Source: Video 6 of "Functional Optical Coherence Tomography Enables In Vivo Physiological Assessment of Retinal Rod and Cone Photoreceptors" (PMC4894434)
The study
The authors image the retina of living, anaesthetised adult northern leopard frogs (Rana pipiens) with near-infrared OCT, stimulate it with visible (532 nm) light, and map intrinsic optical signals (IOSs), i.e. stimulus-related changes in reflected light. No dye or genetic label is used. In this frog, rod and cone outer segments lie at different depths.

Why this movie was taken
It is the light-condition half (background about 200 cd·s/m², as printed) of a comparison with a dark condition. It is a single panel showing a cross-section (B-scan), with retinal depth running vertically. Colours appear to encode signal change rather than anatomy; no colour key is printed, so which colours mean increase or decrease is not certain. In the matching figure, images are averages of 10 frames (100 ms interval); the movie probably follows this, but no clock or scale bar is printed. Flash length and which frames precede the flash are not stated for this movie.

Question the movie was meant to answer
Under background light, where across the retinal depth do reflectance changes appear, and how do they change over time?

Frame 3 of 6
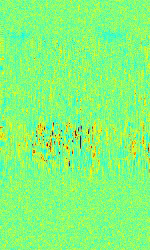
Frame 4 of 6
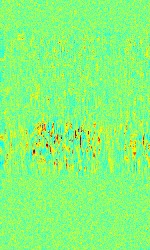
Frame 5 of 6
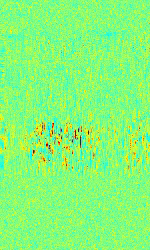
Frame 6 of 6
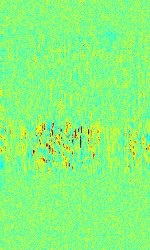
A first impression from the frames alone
Gaps in the photoreceptor response lie beneath fluctuating inner-surface patches: probable vessel shadows. Frames: the response is split into a central stretch and an edge group. The diffuse surface patches sit over the gap between them and over the opposite flank. The earlier notes found an inverse correlation of about -0.8, present even with pre-response maps. Knowledge: frogs have vessels on the vitreal surface, and blood attenuates and decorrelates the OCT beam. Inference: the apparent response map may be partly a map of overlying vessels, which would bias any measure of response width or strength.

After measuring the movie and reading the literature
Surface blood vessels may mask retinal response
In two cross-sections of living frog retina, all three flickering patches on the inner surface sit above strips where the light-sensing cells' flash response looks weak, possibly because small blood vessels there block imaging light, though that cause was not tested.

What could not be tested comes first. There is no angiography or raw structural movie of this field, and the stimulus was not moved. The cause therefore rests on alignment. The one mechanism test available, in another movie, went the wrong way: dim pixels changed relatively more, not less.

What is seen is firm for this movie. Frog photoreceptors lie beneath vessels on the inner retinal surface. After the flash the photoreceptor band is strong in a central stretch and at the right edge, but weak in two strips, with about 40% of the central fluctuation (SD 0.09 against 0.22) and the same background before it. Both of the 2 surface patches lie over these strips. They are present before the flash and change sign between frames. Surface fluctuation and response are inversely related across columns, r = -0.74, or -0.69 from pre-flash frames; 2% of shifted or flipped profiles do as well. Most other depths show nothing similar, though rows just under the surface show a weaker relation.

Of the 2 other response movies with patches, 1 passes. The dark movie has one patch over one central gap (r = -0.60, 4%), a layout that argues against a stimulus simply brighter in the centre; but its patch is weak and narrower than the gap. Movie s4 fails (22%). So the alignment holds in 2 of 3 movies, for 3 of 3 patches in those two. Movie s2 has no patch and no broad gap, yet its column minimum is as deep, so uneven response alone is not a vessel sign.

The paper's Fig 6b1 shows smooth, speckle-free domes at the patch columns and mostly dim bands below, with a bright granule in the right strip. In Fig 6a1 the gap is a dim column. Fig 2 shows surface vessels as bumps, without an obvious photoreceptor shadow. I infer small vessels dimming the probe light, probability 0.65. A ratio map should cancel plain dimming unless a background floor matters; Fig 6b3 has such a floor, but its role is unproven. The strips are not silent: post-flash patterns repeat between frames. Vessels may also absorb the green flash, which cannot be separated here; patchy photoreceptor reflectivity is the main rival.

The authors discuss vessels for registration and possible hemodynamic artefact; I found no mention of masked photoreceptors. Vessels degrading outer-segment signals is known in rat (PMC11186825). What remains is a probable frog instance in two fields, and a caution about comparing pixel counts between them.

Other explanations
Patchy photoreceptor reflectivity or pigment, independent of vessels: 0.20. For: s2 has an equally deep column minimum without surface patches; the paper invokes melanosome movement; the dark patch is narrower than its gap. Against: patch-gap alignment in two fields; inner layers also dim in Fig 6a1. | Vessel blocks the green flash, so photoreceptors below truly respond less (haemoglobin absorbs 532 nm more than near-infrared, established knowledge): 0.08 as main cause. For: response in the strips is weak but reproducible, and a ratio would not cancel it. Against: Fig 6 also shows structural dimming; not separable here. | Limited stimulus, or vignetting: 0.03 for the light and dark fields. Against: opposite layouts and recovery at the right edge. It may well explain s4's flanks. | Chance alignment of smooth profiles with few patches: 0.03; 2% and 4% of shifts in two movies, 22% in the third. | Motion, registration or encoding artefact: 0.01; frames are distinct and most control depths flat.

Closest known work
Nearest, opened at matching passages: PMC11186825: phase-based optoretinography in rats, high variance of outer-segment and subretinal signals underneath two large vessels; noisy traces, mostly low signal-to-noise or under vessels, excluded. Same: overlying vessels degrade the photoreceptor optical response. Differs: rat, phase signal, more variance rather than a weak strip. Left as new: only a probable instance in frog, in intensity maps, in two fields. PMC9013890 (opened at matching passages): angiography maps used to separate neural from hemodynamic signals; same: vessels handled separately; differs: no shadow gap in the passages seen. Abstracts/openings only: PMC5915389, PMC8785979, PMC7254351 (OCT shadows and vessel tails), PMC4405364 and PMC10526895 (human vessel shadows and angioscotomas, relevant to the stimulus-blocking rival).

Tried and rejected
Repeated or spliced frames: none. Smoothness artefact: most control depths show no such relation; rows 50-66 show a weaker one. Stimulus centre: the dark field has the opposite layout. Total absence of response in the strips: rejected, patterns repeat. Noise-floor mechanism on s8: came out against. s4 as a clean replicate: failed the shift test. s2 as a clean negative control: weakened by its equally deep column minimum. Measuring Fig 6 in pixels: not possible, figures are not in the sandbox, so alignment was read by eye.

